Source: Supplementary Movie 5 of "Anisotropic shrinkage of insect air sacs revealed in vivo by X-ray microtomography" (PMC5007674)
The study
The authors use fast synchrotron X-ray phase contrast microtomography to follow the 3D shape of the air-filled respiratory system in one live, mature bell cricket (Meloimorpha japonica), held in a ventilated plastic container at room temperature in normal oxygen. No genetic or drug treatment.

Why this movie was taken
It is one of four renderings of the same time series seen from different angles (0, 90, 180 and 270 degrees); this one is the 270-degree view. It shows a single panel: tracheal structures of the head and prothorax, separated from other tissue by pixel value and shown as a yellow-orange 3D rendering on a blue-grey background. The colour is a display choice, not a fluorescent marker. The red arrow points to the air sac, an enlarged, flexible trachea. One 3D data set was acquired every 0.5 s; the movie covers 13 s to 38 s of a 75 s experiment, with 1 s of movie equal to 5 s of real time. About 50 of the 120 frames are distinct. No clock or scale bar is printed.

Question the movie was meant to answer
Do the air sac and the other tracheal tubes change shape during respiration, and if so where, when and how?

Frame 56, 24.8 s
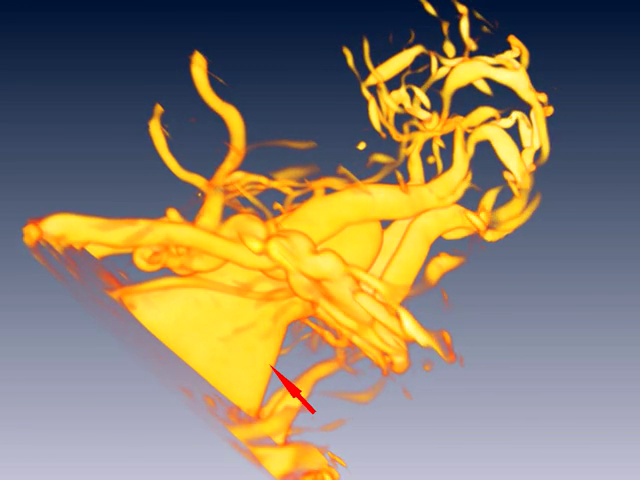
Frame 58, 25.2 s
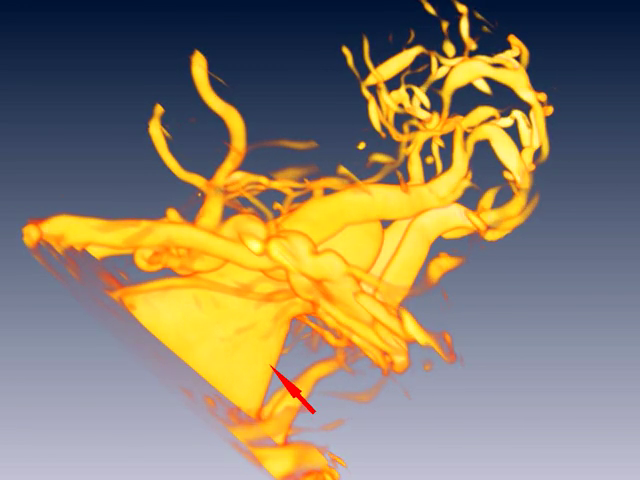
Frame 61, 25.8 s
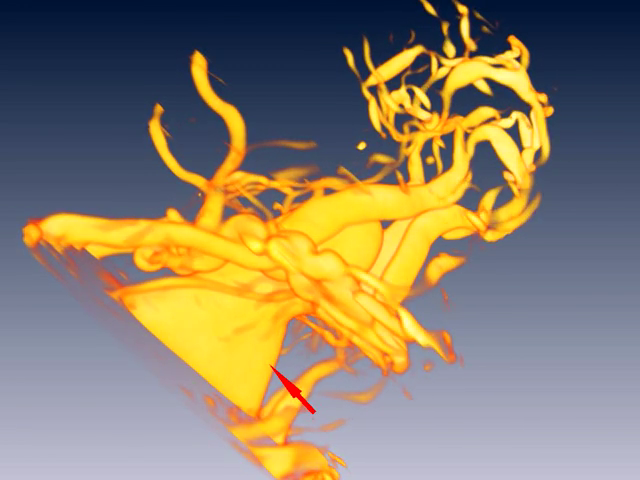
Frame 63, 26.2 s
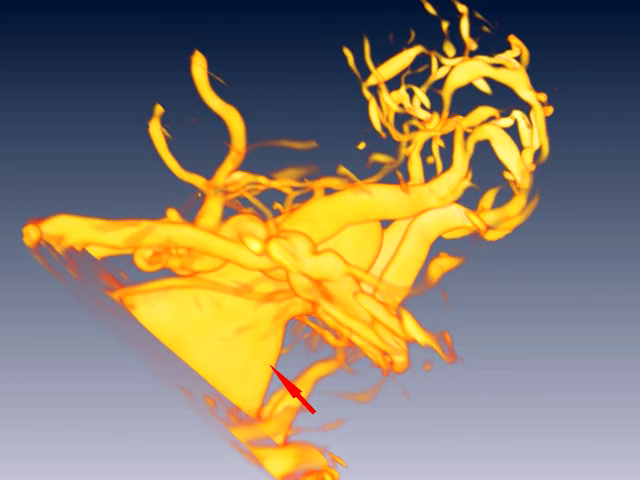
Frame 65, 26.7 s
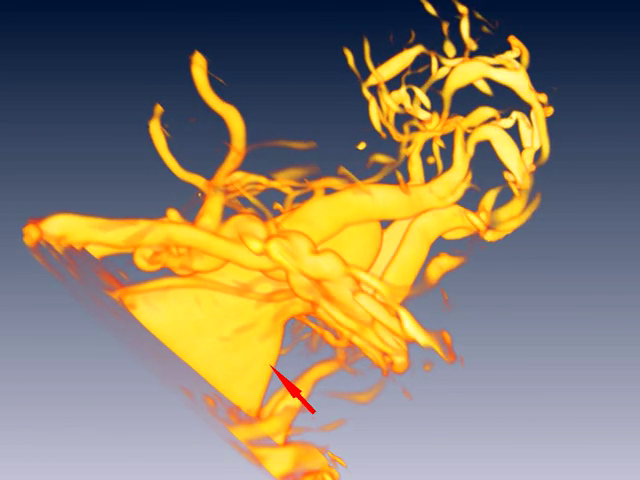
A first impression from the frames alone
The sac bulges outward beside a region that is being pressed inward. Frames: at 25.2 s the free edge moves out along much of its length while the corner, which began to withdraw at 24.8 s, stays recessed, leaving a sharp shoulder. The bulge has largely gone by 25.8 s. Inference: one uniform rise in pressure outside the whole sac would not easily give opposite movements. Gas may be displaced inside the sac from a squeezed front part toward the wider rear part, so the sac would act as linked chambers rather than one bellows. Alternatively, the wall rolls or tilts in depth and only its outline bulges.

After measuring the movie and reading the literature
Sac's rear swells while its front shrinks
In one live cricket, the rear of the prothoracic air sac grew while the middle and front shrank at 25 s, which the paper already plots; at all seven such squeezes the rear was larger than its own breathing cycle predicts, but whether gas moves between the parts is untested.

What could not be tested comes first: no movie measures gas flow, pressure or the full volume of each part, so movement of gas inside the sac stays an inference. Everything below comes from one cricket and one 75 s scan.

The observation holds. Between 24.5 and 25.0 s the sac's long free edge steps outward by about 0.5-3 px while the corner beside it withdraws; quiet scatter is 0.17 px and reference regions hardly move. The bulge appears at 3 of 3 pulses in this movie, but with a freshly withdrawing corner at only 1 of 3.

At 25 s the bulge goes with real local growth. The rear section (slice 110) gains 3.0% while the middle loses 1.1% and the front 6.9%, and the isolated sac shows rear wall out, middle wall in. The outline is nevertheless a poor gauge: at 14 s the edge bulges while slice 110 shrinks by 2.7%.

Are the parts linked? The rear has its own roughly 8.5 s cycle and was just refilling at 25 s. I therefore compared each pulse with pulse-free moments on the same limb and at similar size. The rear exceeded expectation in 7 of 7 pulses. Against this, it grew outright in only 5 of 7, the excess at 74 s was near zero, some matches rest on one to three steps, and a simpler measure was negative at 14 s and unremarkable at 47 and 74 s. The test was chosen after seeing the data.

Is gas passed backward? The first reader's prediction, that front loss and rear gain nearly match, fails: by eye from the published plots the front and middle lose about 0.0106 mm3 and the rear gains about 0.005. Nor does the rear excess clearly scale with front or middle loss. I give partial transfer 35%, muscle or tissue acting on both parts 35%, and coincidence 20%.

The paper has the essence. Fig. 4, drawn at the 25th second, shows slice 110 expanding and slice 290's left edge shrinking, and Fig. 3b plots opposite segment changes. Its text says all three segments reach a minimum together at 25 s, whereas the rear minimum comes 0.5-1 s earlier. Its proposal is that non-synchronous compression pushes air into the tracheae, not between parts of the sac. Beetle work already shows that pressure around sacs need not be uniform. What remains is a small addition, the rear excess at all seven pulses of this animal, with its cause open.

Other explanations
A. Coincidence with the rear's own refilling (about 20%). For: rear minimum at 24.0 s; 36 and 61 s also lie on rising limbs; 25 s maximum rise step (3.2%) is no larger than in pulse-free cycles (3.3-3.6%). Against: 7 of 7 positive after matching for limb and size; the two largest rise steps of eight cycles (4.6, 4.8%) are pulse cycles.
B. Muscle or neighbouring tissue squeezes the front and pulls or unloads the rear wall, air then entering the rear from any source (about 35%). For: paper says adjacent muscle moves with the slice-110 wall; sharp corner of slice 110 at 24.5-25.0 s; excess does not scale clearly with front loss. Against: no muscle action resolved.
C. Rolling or tilt with no local gain. Refuted for 25 s by the slice areas, but it, or change near but not in slice 110, must explain the 14 s bulge, where that area fell.
D. Motion within the 0.5 s scan sharpens the shoulder: possible for one volume, unlikely for 7 of 7 (about 5%; remaining about 5% other).
E. Drift or rendering: rejected.

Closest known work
Nearest: PMC5007674 (source, opened): same event and animal; opposite movements at 25 s described and plotted. Left as new: only the 7 of 7 rear excess at the pulses and the corrected timing of the rear minimum.
PMC6465363 (opened, passages): pressure can differ between abdomen and thorax of a beetle; cites grasshopper head and abdominal air sacs behaving differently. Same: surrounding pressure need not be uniform. Differs: between body regions, not within one sac.
PMC11418177 (opened, passages): flight muscle contraction expands hawkmoth metathoracic air sacs and pressurises mesothoracic ones. Differs: separate sacs, flight.
PMC3061581 (opened, passages): compression and inflation of Manduca pupal air sacs by MRI; no opposite movement within one sac in the passages read.

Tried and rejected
First slanted edge profiles were confounded by the arrow and cut edge; row edges replaced them, some rows still unusable. Support-function matching of Movie 5's edge to slice contours was weak (best about 0.6), and the edge correlated weakly and negatively with slice 110 area (about -0.15 to -0.3 at zero lag), so the edge-to-slice match is inferred from position. The kick measure with circular shift (mean 1.7%, none of 20,000 draws as large but only about 139 distinct shifts) is replaced by the state-matched test; both were chosen after seeing the data. My earlier title, that squeezing the front inflates the rear, is withdrawn as causal. Movie 4 could not be opened; a Movie 6 script ran out of memory and was redone. Figure volumes were read by eye. Search covered open papers only.

